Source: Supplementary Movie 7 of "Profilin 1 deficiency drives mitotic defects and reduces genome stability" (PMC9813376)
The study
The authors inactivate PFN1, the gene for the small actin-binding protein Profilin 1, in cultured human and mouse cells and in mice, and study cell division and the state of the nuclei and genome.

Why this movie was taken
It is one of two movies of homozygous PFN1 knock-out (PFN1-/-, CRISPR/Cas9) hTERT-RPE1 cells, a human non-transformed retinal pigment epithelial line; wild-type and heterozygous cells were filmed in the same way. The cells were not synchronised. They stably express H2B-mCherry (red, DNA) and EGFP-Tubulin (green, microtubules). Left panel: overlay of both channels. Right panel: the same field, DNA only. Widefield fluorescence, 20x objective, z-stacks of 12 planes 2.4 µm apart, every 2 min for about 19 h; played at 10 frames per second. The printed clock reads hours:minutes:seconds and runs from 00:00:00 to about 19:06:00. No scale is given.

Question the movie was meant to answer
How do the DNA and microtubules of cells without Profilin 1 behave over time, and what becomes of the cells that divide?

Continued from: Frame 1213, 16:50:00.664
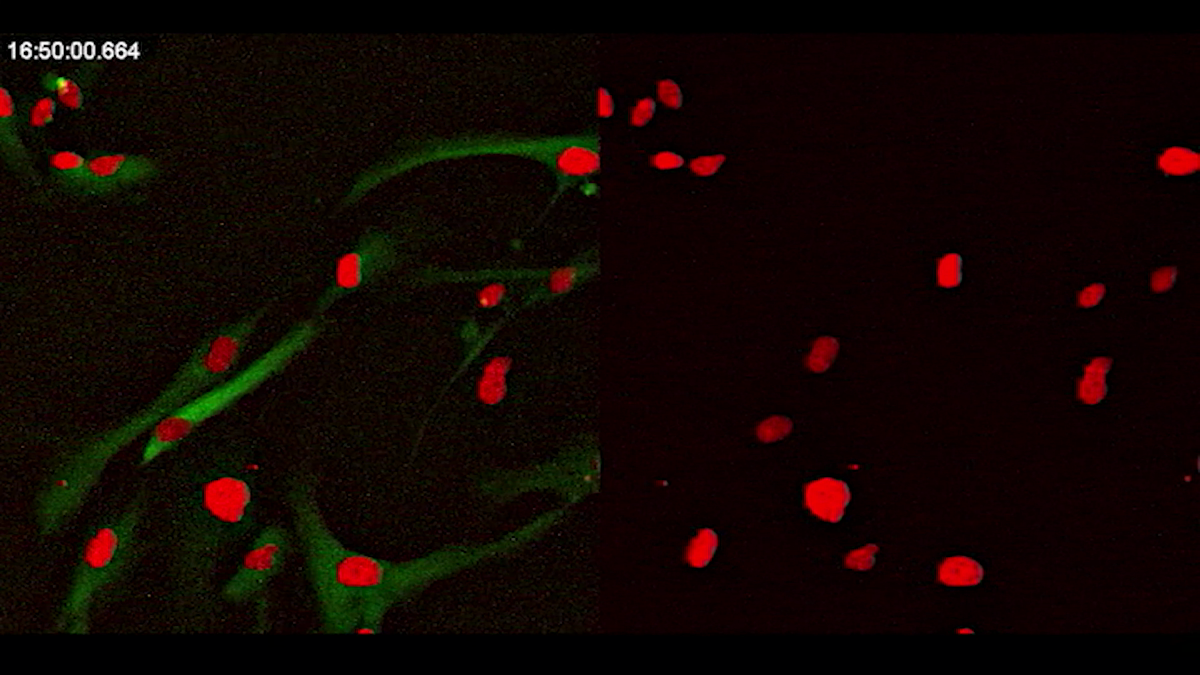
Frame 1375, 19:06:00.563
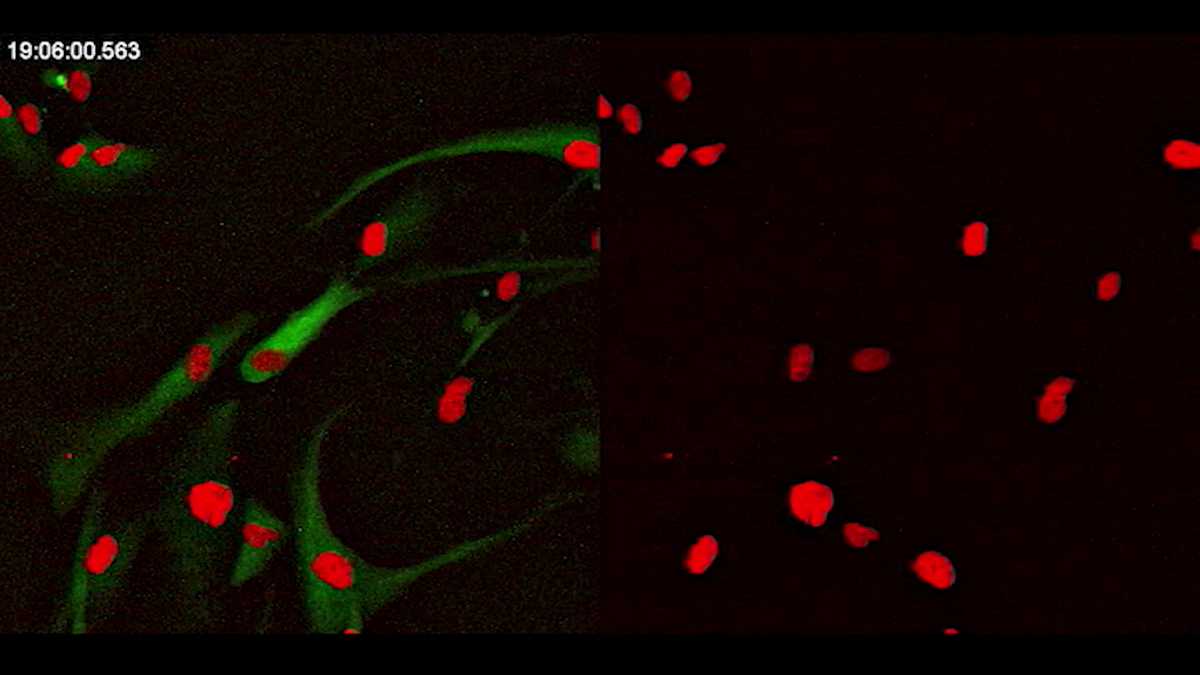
The movie ends with the cells in interphase and still migrating. The brightest tubulin cell draws its rear forward faster than its front advances, so its body shortens by about a third and thickens. Its nucleus passes close to the dimmer neighbour's at about 17:36 to 17:58, then leaves, again showing two separate cells.

The largest nucleus keeps its lobed outline, but its H2B dot is now about a fifth farther away, so the approach I noted earlier was only fluctuation. The dot lies along this cell's faint tubulin-positive process, as a cytoplasmic chromatin fragment would, and has persisted since the faulty division. The corner pair stays close in one tubulin-positive area, two cells overlapping, while the two nuclei above part further. The waisted nucleus keeps its shape.

No mitosis is visible after about 05:04. Across the few divisions seen, chromosome segregation ranged from apparently clean to bridged, with lasting nuclear damage, and cleavage gave two daughters wherever both could be followed; attributing the bridge to Profilin 1 loss needs many more divisions.

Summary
RPE1 cells normally round up, segregate chromosomes on a bipolar spindle, cleave with an actin ring and respread. Without Profilin 1 these steps still occur, but sometimes go wrong. Actin is unlabelled, so its role is inferred. I saw three divisions, and a fourth had probably just ended at 00:00, since two touching nuclei with a midbody-like bar swelled and crawled apart. One cell rounded by about 00:30, stayed round for about 70 minutes, and from 01:42 cleaved with chromatin poorly parted. Its two daughters crawled apart from about 04:00, with H2B specks strung between them on a faint thread until about 06:36; this chromatin bridge later thinned or broke. One daughter kept a lobed nucleus and a trailing H2B fragment until 19:06. The corner cell entered anaphase at about 02:00 and cleaved to a thin tubulin bridge by 02:06 to 02:16; its daughters lay together, then parted by about 12:00. The tiny cell went from metaphase to anaphase by 05:04 without visible lagging chromatin, and the tubulin thread between its daughters was gone by about 05:50. Interphase cells kept migrating, and several probable micronuclei persisted.

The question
The movie answers partly. Dividing cells can still round, separate chromosomes and part: the tiny cell shows this at 04:54–05:50, and the corner cell probably does too. The long-rounded cell shows slow mitosis and faulty segregation at 00:30–02:02, a bridge at 04:00–07:32 and lasting nuclear damage at 13:18 and 19:06. In the wild-type movie, three divisions that could be timed took about 23 to 30 minutes from prophase to anaphase, so about 70 minutes of rounding is long, though the start of this mitosis is hidden. Nuclei that shared one tubulin-positive area later had come from separate cells, so I found no proven binucleate cell. I saw no division-linked death. Micronuclei and misshapen nuclei already present at 00:00 fit earlier errors. Three divisions cannot give a failure rate or tie the errors to Profilin 1 loss.

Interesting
First, both daughters of the bridged division had unusually large nuclei by 07:32, and the lobed one stayed large. The mother may have been polyploid, although flattening could enlarge nuclei. I am moderately sure of the size, unsure of the cause. Integrated H2B intensity across the z-stack and chromosome FISH would test it.

Second, I saw no mitosis after about 05:04, but the wild-type movie is similar: about six divisions before about 05:10 and none clear afterwards. The silence is therefore weak evidence for an arrest caused by Profilin 1 loss; phototoxicity or chance in a small field fits both films. Filming with less light, with EdU and p53/p21 staining, would separate these.

Third, the bridge stretched unevenly, opening in its middle as the daughters crawled away. In RPE1 cells bridges last about ten hours and need actin assembly and myosin to break [PMC7347108], so weaker actin assembly without Profilin 1 might prolong them. That is a guess from one bridge. Measuring bridge lifetimes in wild-type, knock-out and PFN1 re-expressing cells, with a sensitive bridge marker, would test it.

